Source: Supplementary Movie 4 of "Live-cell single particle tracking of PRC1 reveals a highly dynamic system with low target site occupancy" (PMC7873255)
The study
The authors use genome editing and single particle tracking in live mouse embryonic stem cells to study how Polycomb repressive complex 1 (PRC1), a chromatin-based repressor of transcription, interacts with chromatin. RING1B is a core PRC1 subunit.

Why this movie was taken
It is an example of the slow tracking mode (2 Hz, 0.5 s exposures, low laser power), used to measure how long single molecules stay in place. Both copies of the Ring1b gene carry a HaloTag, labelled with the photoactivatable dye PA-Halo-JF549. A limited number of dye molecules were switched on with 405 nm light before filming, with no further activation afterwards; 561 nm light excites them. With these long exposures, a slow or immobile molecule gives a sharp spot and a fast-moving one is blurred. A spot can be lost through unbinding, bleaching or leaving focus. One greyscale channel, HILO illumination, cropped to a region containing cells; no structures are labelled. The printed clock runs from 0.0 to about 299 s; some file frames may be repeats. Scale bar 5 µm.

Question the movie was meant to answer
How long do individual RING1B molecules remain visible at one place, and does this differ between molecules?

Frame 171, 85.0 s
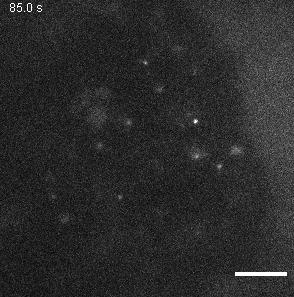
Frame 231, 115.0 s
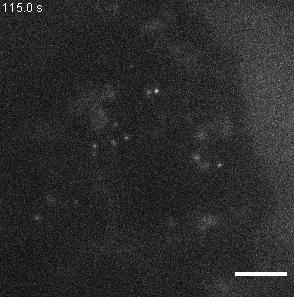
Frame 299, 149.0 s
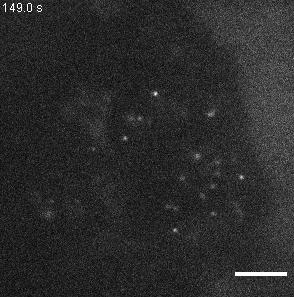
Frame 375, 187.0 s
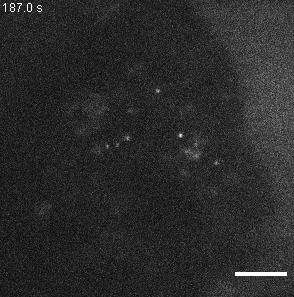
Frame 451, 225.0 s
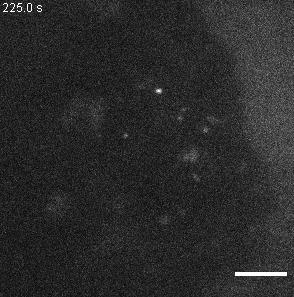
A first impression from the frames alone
A place that stays RING1B-occupied for almost four minutes while switching between compact and spread forms. Seen: signal stays near this place from about 61.5 s to 299.0 s. It is broad at 85, 162, 170.5 and 225 s, and compact at 149, 263, 273 and 290 s. A held spot also lay within about 0.5 um of it at 16-25 s. Well-followed single molecules elsewhere vanish after about a minute. Inference: this may be a small hub where several weakly held RING1B molecules are exchanged, or one tethered molecule on chromatin that moves axially. The notes changed their view of it several times, so it remains unexplained.

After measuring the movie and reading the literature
One RING1B spot stays for four minutes
One spot of the gene-silencing protein RING1B, out of 36 followed for at least 20 seconds in this movie, stays in view for the last four minutes without going dark, and its changes in sharpness are gradual or due to other molecules passing, not a flip between two forms.

What cannot be tested comes first. The site is still lit when filming stops, so single-step bleaching, the best sign of one molecule, is unavailable. There is no second 2 Hz movie, no H2B or dye-only control at this speed, no axial tracking and no Polycomb-body marker.

What is seen: one site in one movie. The place is dark at 43-53 s, a blurred signal moves in, and one track then runs 240 s to the last frame. It is the longest of 36 tracks of at least 20 s, and none of 476 later frames falls below half its median. The persistence is real.

The switching is not. Widths form one broad distribution and wander over tens of seconds, and the extremes coincide with molecules crossing or landing nearby. The site's fluctuations are not exceptional either: sixth and seventh of 36 on two measures. The reader's comparison with one-minute molecules fails, since four others last 129-187 s.

I favour one stably held molecule slowly coming into focus, with light added by neighbours, at about 55%. A reference molecule that arrives broad, sharpens and is lost in one step after 177 s shows that much of this behaviour is possible for one emitter. In its sharpest phase the site has one-dye brightness.

Three results count against it. Total light is higher before about 230 s and falls during 222-232 s. Total rises with width, which simple defocus does not predict, though 2 of 7 other tracks tested also show this. And a single bleaching time fitted to this movie predicts only 0.14 tracks this long, or 0.04 without the site. Two unresolved molecules, replacement at a hub, or a non-specific granule therefore remain open.

An earlier molecule sat 0.3 um away at 9.5-30.5 s. Searching the whole movie for such reoccupation first gave 10 of 49 tracks against 1.5 expected, but most gaps were not dark. Only two dark gaps of 20 s or more remain, this site and one other, against 0.4-0.7 expected. That is a hint, not a result.

Movie 5 has 4 of 323 tracks of at least 240 s, one a large blur; fixed signals also occur in the 30 s H2B and NLS movies. The paper already reports RING1B binding beyond 100 s, and its review file debates exactly this exchange question and plots intensities for nearly 300 s. What is left is an unexplained detail of one site, scored low.

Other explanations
1. EXCHANGE HUB OR POLYCOMB BODY (about 17%). For: extra light before 230 s; 240 s is longer than the fitted bleaching time allows, which replacement would explain; true dark-gap reoccupation at this place (29 s gap). Five tracks of at least 5 s lie 0.7-1.4 um away, reached by 0.7% of grid places. Against: no gaps for 240 s at low labelling; the grid test was post hoc, another long track also has 5 and an unrelated place 7, and with shorter tracks counted the site is ordinary (9.7-12.8% of places do as well).

2. TWO OR MORE LONG-LIVED MOLECULES UNRESOLVED UNTIL ABOUT 230 s (about 20%). For: radius-6 medians fall 4,610, 2,850, 2,124 across 222-232 s. Against: spread over about 10 s during a crossing event; no clean step.

3. NON-SPECIFIC GRANULE OR DYE AGGREGATE (about 8%). For: survival beyond the fitted bleaching time; a stable blurred structure elsewhere in the field; fixed signals in controls. Against: single-dye brightness and appearance from dark.

4. FIELD-WIDE FOCUS DRIFT ALONE: not supported. Slow widths correlate weakly with 3 of 4 other tracks sharing enough time (rho 0.34-0.40; fourth 0.15, fifth 0.14), 5 s changes do not (-0.47 to 0.14).

5. REPEATED FRAMES OR CLIPPING: excluded for the site.

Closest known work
NEAREST, OPENED: PMC7873255 (source). Same: RING1B bound beyond 100 s, to hundreds of seconds at 0.033 Hz; intensity constancy and exchange argued in its review file. Left as new: only the description of one site's width and light over 240 s, with an unexplained excess before 230 s. That is a detail, not a new phenomenon.

PMC5056789 (opened, passages): Cbx7 in mouse ES cells, stable residence 7.3 s under other settings; no minutes-long site in what I read.

PMC5666676 (opened, passages): Bicoid hubs in fly embryos, clustered binding events with about 1 s specific binding. Same: repeated binding in one small place. Differs: protein, organism, timescale; there clustering was counted over 109 nuclei.

Search result only, not opened: PMC5970213 (Cbx7/Ezh2 residence), PMC11042322 (Zelda hubs), PMC4557296 (HP1alpha rebinding at neighbouring sites in vitro).

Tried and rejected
- Two-state switching: not supported.
- Constant-photon defocus as whole story: rejected before about 230 s.
- 'Others vanish after about a minute': false for 4 tracks.
- My first claim that 240 s is expected by chance from Fig. 2e: weakened. The movie's own fit predicts 0.14, or 0.04 without the site.
- Reoccupation across the movie: 10 of 49 tracks at first; mostly tracks broken while signal persisted. Dark gaps of 20 s or more in 2 pairs only.
- Visitor enrichment: post hoc and matched elsewhere.
- One-step loss as a universal single-molecule check: only 18 of 33 ended tracks go dark.
- Common focus drift: not supported.

